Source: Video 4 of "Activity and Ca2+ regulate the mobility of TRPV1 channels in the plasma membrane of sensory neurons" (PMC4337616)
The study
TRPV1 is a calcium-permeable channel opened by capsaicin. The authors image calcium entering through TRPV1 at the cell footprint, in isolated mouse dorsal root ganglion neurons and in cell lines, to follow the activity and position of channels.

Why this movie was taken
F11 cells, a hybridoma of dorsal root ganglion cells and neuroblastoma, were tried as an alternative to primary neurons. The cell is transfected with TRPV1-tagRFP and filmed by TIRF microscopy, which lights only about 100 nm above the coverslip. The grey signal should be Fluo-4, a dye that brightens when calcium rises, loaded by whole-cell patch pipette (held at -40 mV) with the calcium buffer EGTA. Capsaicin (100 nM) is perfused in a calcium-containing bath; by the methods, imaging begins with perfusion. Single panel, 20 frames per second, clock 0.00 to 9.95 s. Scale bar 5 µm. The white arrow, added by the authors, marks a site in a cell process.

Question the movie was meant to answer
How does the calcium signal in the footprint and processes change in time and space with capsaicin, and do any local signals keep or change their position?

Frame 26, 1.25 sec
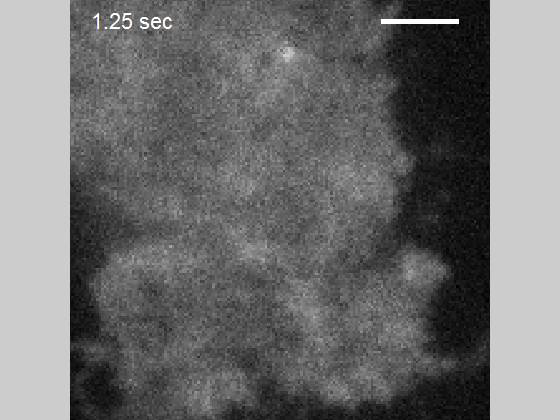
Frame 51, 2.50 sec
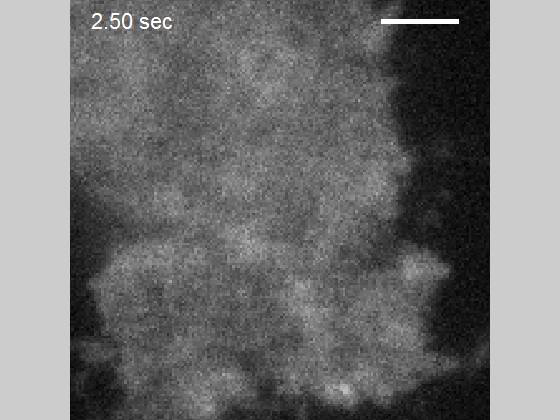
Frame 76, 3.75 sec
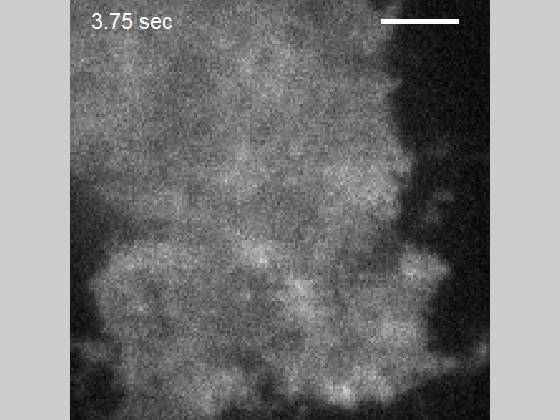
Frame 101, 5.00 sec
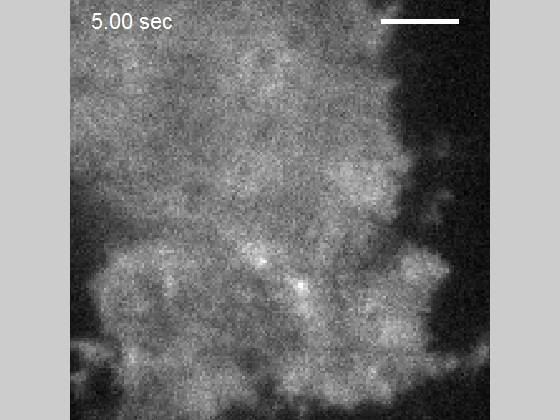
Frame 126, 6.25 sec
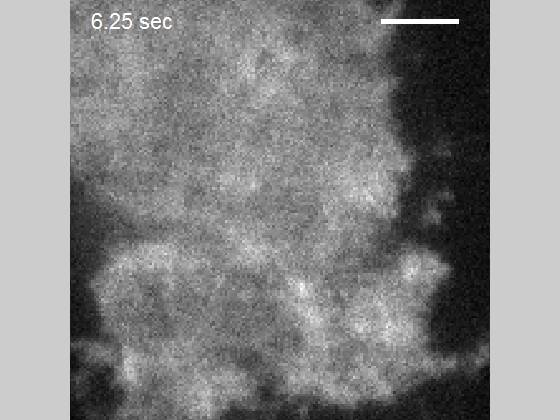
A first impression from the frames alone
Separate calcium flashes sit around the rim of one ring about 2.5 µm across, and one rim position lights again nearly 6 s later. Seen: Fluo-4 shows a faint ring with a darker centre in the upper footprint in many frames (for example 0.85, 2.25, 6.50, 8.20 and 8.50 s). The broad spot at 1.25 s, the narrow spot at 1.40 s and two small spots at 7.10 s all lie on or near its rim. One of the 7.10 s spots is, by eye, where the 1.25 s spot was. The notes treated the first two as unrelated sources and missed the 7.10 s pair. Inference: the ring could be an organelle close to the membrane that excludes dye, an adhesion or a membrane invagination, with channels or ER contacts at its edge. Independent single channels would not be expected to share such a small structure, but few events are involved.

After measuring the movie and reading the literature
Calcium flashes near one ring: probably coincidence
In one cell given capsaicin, a patch under the membrane flashed with calcium three times and a much smaller spot 1.3 µm away lit once, but the 'ring' they seem to share looks like ordinary patchiness of the cell's underside, and the flashes on it are not clearly more than chance would give.

No marker image of this cell exists, so what the ring is, and whether TRPV1 makes the flashes, cannot be tested here. What can be tested is whether the flashes, the ring and their link are real, in one cell.

The flashes are mostly real. A broad one, 0.9 µm wide, appears at 1.20-1.25 s on a bright patch right of a dim hole. The patch lights again at 7.10 s, weakly (z 5.8), and at 7.75-7.95 s (z 7.3), an episode the reader missed. The centres differ by 0.26-0.32 µm, more than the fit error, so the patch repeats but perhaps not the same point. A second site 1.3 µm away lights once, from 1.30 to about 1.65 s; it is 0.4 µm wide, fixed, and rises and falls gradually. The claimed pair at 7.10 s is one flash beside a static patch.

The ring is stable, correlating 0.97-0.98 with the first second, but ordinary. The footprint holds 25 such holes, and random texture of the same spectrum gives one as strong in 43% of trials. Patchiness is expected where a footprint lies unevenly in the evanescent field, as the authors say of their other F11 movie.

The link is not established. Around the hole are 4 events against 1.1-1.7 at random centres (p 0.08-0.15), from 2 sites (p 0.11-0.25); a larger ring as the reader drew it has 3 events (p 0.18-0.28). None allows for picking the ring after seeing the events. Against my reading, this is the only one of 11 upper holes with 4 events, and pooled rims hold 54% of sites against 42-45% expected (p 0.04-0.11). Flashes prefer bright patches generally, so rims should collect some.

Relighting at one place is common in this cell: 23 of 56 sites repeat, 15 expected after matching brightness. In Video 5, 5 of 8 strong sites relit, although its overall repeat count was not above chance and the detector was badly calibrated there. The source paper titles this movie 'Immobile and mobile sparklets' and shows a reopening site in a neuron; repeated sites are also known for L-type channels.

At about 75% I conclude that two unlike calcium sites happen to border one dim patch. That the narrow one is calcium in a thin process is inference. TRPV1 as source is inferred too, since untransfected HEK cells also show calcium events.

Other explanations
1. A real organelle, adhesion or invagination with calcium entry at its edge: about 12%. For: stable hole; upper-half rank 1 of 11; weak pooled rim excess. Against: not significant at this ring, ordinary texture strength. Untested: any marker.
2. B is calcium in a thin process or small compartment under the footprint (about 50% for B alone; compatible with the best explanation). For: near-diffraction width, high contrast, graded decay; the paper says processes run under F11 footprints. Against: no elongated shape seen.
3. B is a fluorescent particle or molecule (about 15% for B alone). For: fixed, narrow. Against: graded rise and decay.
4. Movement or signalling from A to B (about 5%). For: B starts at frame 27 as A ends at 26. Against: 1.3 µm in 50 ms is about 8 µm²/s, too fast for a membrane channel (inference); A fires again at its patch; close neighbours in time are not enriched (1 v 4.2 expected, p 0.985).
5. A's sites are a slowly moving channel or neighbouring channels in one patch (about 50% for A alone). For: shifts of 0.26-0.32 µm exceed fit error. Against: background texture could bias fits.
6. Noise, drift or compression: under 2% for 1.25, 1.40 and 7.90 s; about 10% for 7.10 s alone.

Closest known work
Nearest: PMC4337616 (opened): immobile sparklets, named for this movie and shown reopening in a neuron. Left as new: only the ring arrangement, which is not supported.
PMC3974850 (opened): L-type sparklets in bladder muscle 'often, but not always, repetitively occurred at the same sites'; same repetition, other channel and cell, no ring.
PMC6399350 (opened): freely diffusing single TRPV1 near Orai1; no ring or repeat-site claim in the passages read.
PMC4285862 (opened): TIRF review; evanescent light falls off with distance and membranes may ruffle or invaginate; general support for patchiness.
PMC5698423 (abstract only): TRPV4 protein islands, not calcium flashes.
No paper on TRPV1 sparklets around a ring appeared in 7 searches.

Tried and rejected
Drift, duplicate frames and saturation (0% of ring pixels at frames 26 and 143, 0.8% at 159). Second spot at 7.10 s (absent). A-to-B hand-off (not enriched). Ring density with two centres and three annuli (p 0.08-0.30 for events). Video 5 as a ring replicate (detector miscalibrated). My first draft gave 7 of 8 repeating sites in Video 5; a check shows 6 of 8 and the stricter count in a check is 5 of 8.

